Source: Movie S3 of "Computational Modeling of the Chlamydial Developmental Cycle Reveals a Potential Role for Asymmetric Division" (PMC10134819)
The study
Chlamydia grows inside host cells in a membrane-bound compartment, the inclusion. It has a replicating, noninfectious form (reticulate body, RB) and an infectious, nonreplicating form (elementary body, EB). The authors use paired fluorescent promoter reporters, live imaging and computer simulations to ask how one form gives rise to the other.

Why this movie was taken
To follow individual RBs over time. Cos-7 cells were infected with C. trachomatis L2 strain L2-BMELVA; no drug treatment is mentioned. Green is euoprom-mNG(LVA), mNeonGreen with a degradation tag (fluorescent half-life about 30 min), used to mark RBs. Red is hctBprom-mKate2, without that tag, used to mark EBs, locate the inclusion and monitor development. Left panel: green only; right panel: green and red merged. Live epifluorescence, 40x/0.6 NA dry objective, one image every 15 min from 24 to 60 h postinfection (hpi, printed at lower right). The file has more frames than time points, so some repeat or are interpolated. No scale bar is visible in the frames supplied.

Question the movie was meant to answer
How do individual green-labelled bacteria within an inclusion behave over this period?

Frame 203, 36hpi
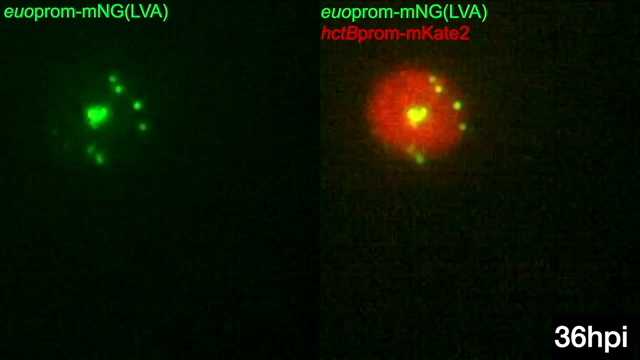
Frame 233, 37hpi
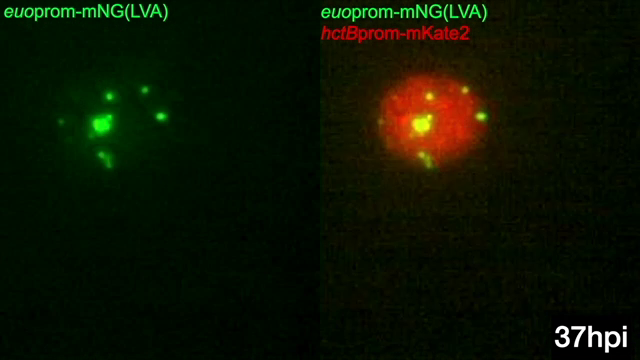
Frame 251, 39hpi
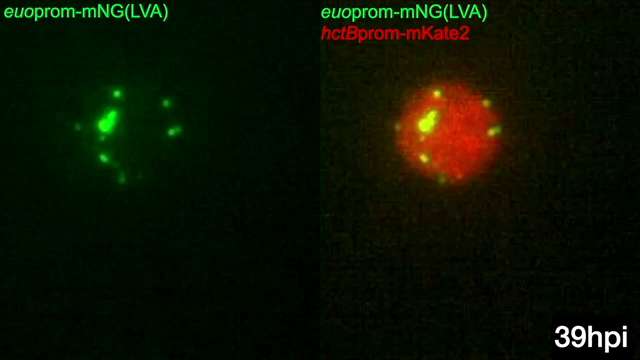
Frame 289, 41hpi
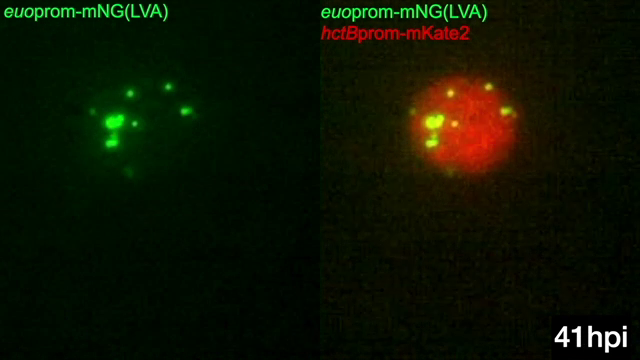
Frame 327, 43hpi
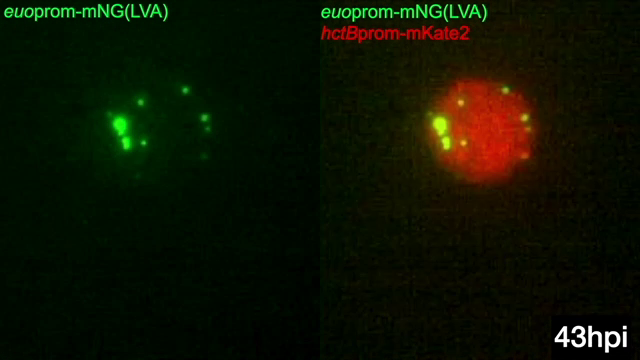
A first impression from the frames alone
Neighbouring RBs show opposite euo trajectories: the inner one brightens and joins the cluster while the outer one fades to nothing. Seen: the lower source was one of the two brightest at 24 hpi and stayed bright until about 35 hpi. By 36-37 hpi a faint inner focus sits beside it. By 38-39 hpi the inner focus is compact and brighter and the outer one weaker. The inner cell then broadens, moves up to the bright cluster and stays there. The outer one is a faint smudge at 40-41 hpi and is gone by about 44 hpi. Established: with a half-life near 30 min, a real drop reports lower euo activity. Inference: this is the movie's best candidate for unequal fates in an RB pair, or for one long-lived RB leaving the euo program. The fade takes several hours, slower than simple decay after abrupt shutoff, so it could be gradual shutoff or defocus. A weak focus seen again near 47-48 hpi below the cluster leaves defocus open.

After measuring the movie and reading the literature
A bright replicating-form Chlamydia source fades, unlabelled
In the one movie used to show that replicating Chlamydia persist like stem cells, one of the bright replicating-form spots lost nearly all its signal over about nine hours while a nearby spot brightened, and the published figure leaves the fading spot unlabelled; what became of the bacteria is not known.

This rests on one inclusion and one fading source. No z-stack, hctA reporter or second live euo movie was available, so cause, fate and frequency are untested.

The movie asks whether replicating Chlamydia (RBs) persist, as expected if each renews itself while producing one intermediate cell, or come and go. The paper says they were easily tracked and did not disappear.

At the lower rim one source did fade. It was probably two to four unresolved RBs, judging from its width and light. It released a small focus at 31 hpi that travelled up the right rim and kept its brightness while followed, to 36.5 hpi. The main source stayed at the bottom edge and dimmed: amplitude 185 at 33.75 hpi, 44 at 40, 21 at 43, halving about every 2.9 h.

Focus is the obvious worry. The spot never widened (mean sigma 3.2 px), while blurring it to the same peak gave about 4.8-5 px, and it stayed on the inclusion's outline. Defocus is unlikely but not excluded. The control spots are imperfect: one kept its amplitude to 48 hpi, but its fitted flux fell with a 4.4 h half-life, and the upper-right track also declined. None lost light on the scale of this source, and the inner focus brightened in the same frames.

That inner focus rose from amplitude 31 to about 180 between 34 and 40 hpi, moved inward and joined the bright cluster. It showed two maxima by 40.5 hpi. It appeared 11-13 px away and approached, and a faint focus had lain there earlier, so 'a dividing pair with unequal fates' is not supported. 'Two neighbours with opposite courses' is.

Against shutoff, the two sources' summed light stayed at 9,400-13,500 until 39 hpi, which would also fit light moving between unresolved clumps. The later loss, from about one RB's worth to near noise over six hours, has no departing focus to explain it. Afterwards its sector was mostly at noise, apart from a weak deeper signal near 54 hpi.

In Fig. 4A, label 2 is on this source at 26 hpi and on the released focus at 36 hpi; at 31 hpi it could mean either. The fading source is visible but unlabelled at 36 and 41 hpi. The paper's statement thus passes over a possible exception in its own movie. One source cannot overturn the model. Others report RB numbers falling late in infection, so this is a single case of a known dispute. Z-stacks with an added hctA reporter would decide it.

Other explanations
1. Clump dispersing unit by unit, no RB switching off (about 20%). For: S left O at 31 hpi with light roughly conserved; O + I flux stays 9,400-13,500 from 34 to 39 hpi. Against: no departing focus was seen for O's last unit after 38 hpi; M itself faded.

2. Defocus (about 15%). For: widefield, no z-stack, a faint smudge at 43-44 hpi. Against: blurring O to the same peak gives fitted sigma 4.8-5 px, observed about 3.2; edge position throughout. The blur is Gaussian, not a real defocus profile, and the small-window fit does not conserve flux, so only width discriminates.

3. I and O sisters of one division (about 10%, overlapping with the others). Against: I appeared 11-13 px away and approached; a faint focus lay there at 31-31.75 hpi. The link across 32-33.5 hpi is broken.

4. Bleaching, drift, splicing or display scaling (about 5%). For: modest flux decline in other spots. Against: far smaller than O's, and I brightens in the same frames.

5. RB death, plasmid loss or conversion to an IB: possible causes of the supported fade, all untested.

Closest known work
Nearest opened: PMC12279117 (passages): says the asymmetric model predicts a maintained RB population, but the authors 'measured a decrease in the number of RBs late in the infection' and have not seen asymmetric division. Same: questions RB persistence. Differs: population counts.

PMC10134819 (source, opened): same movie; concludes RBs persist. Differs: O fades and is unlabelled.

PMC5752669 (passages): fixed 3D EM; asynchronous RB-to-EB conversion. Same in kind; no source followed in time.

PMC11423577 (passages): Euo as a developmental switch; inclusion-level and fixed-cell data.

PMC7567582, PMC2254404: not opened, abstracts only.

Left as new: one followed live source losing reporter output, in the movie offered for persistence, and its missing label.

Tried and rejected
Joint multi-Gaussian fits with free background were unstable (background 0, sigma at its limit) and replaced by ring-background fits. Fits exclude pixels at or above 245, so early O amplitudes may be compressed. Automatic linking of 3a switched identity, c95 covers 2.5 h and S stops at 36.5 hpi, so no clean single-spot control spans the whole fade; 5b comes closest, from 38 hpi. One peak list was sorted wrongly and not used. Red gain at O could not be tested: the inclusion saturates and RBs show in the red panel. Return of O at 45-48 hpi rejected by position; a weak deeper signal near 54 hpi not rejected.

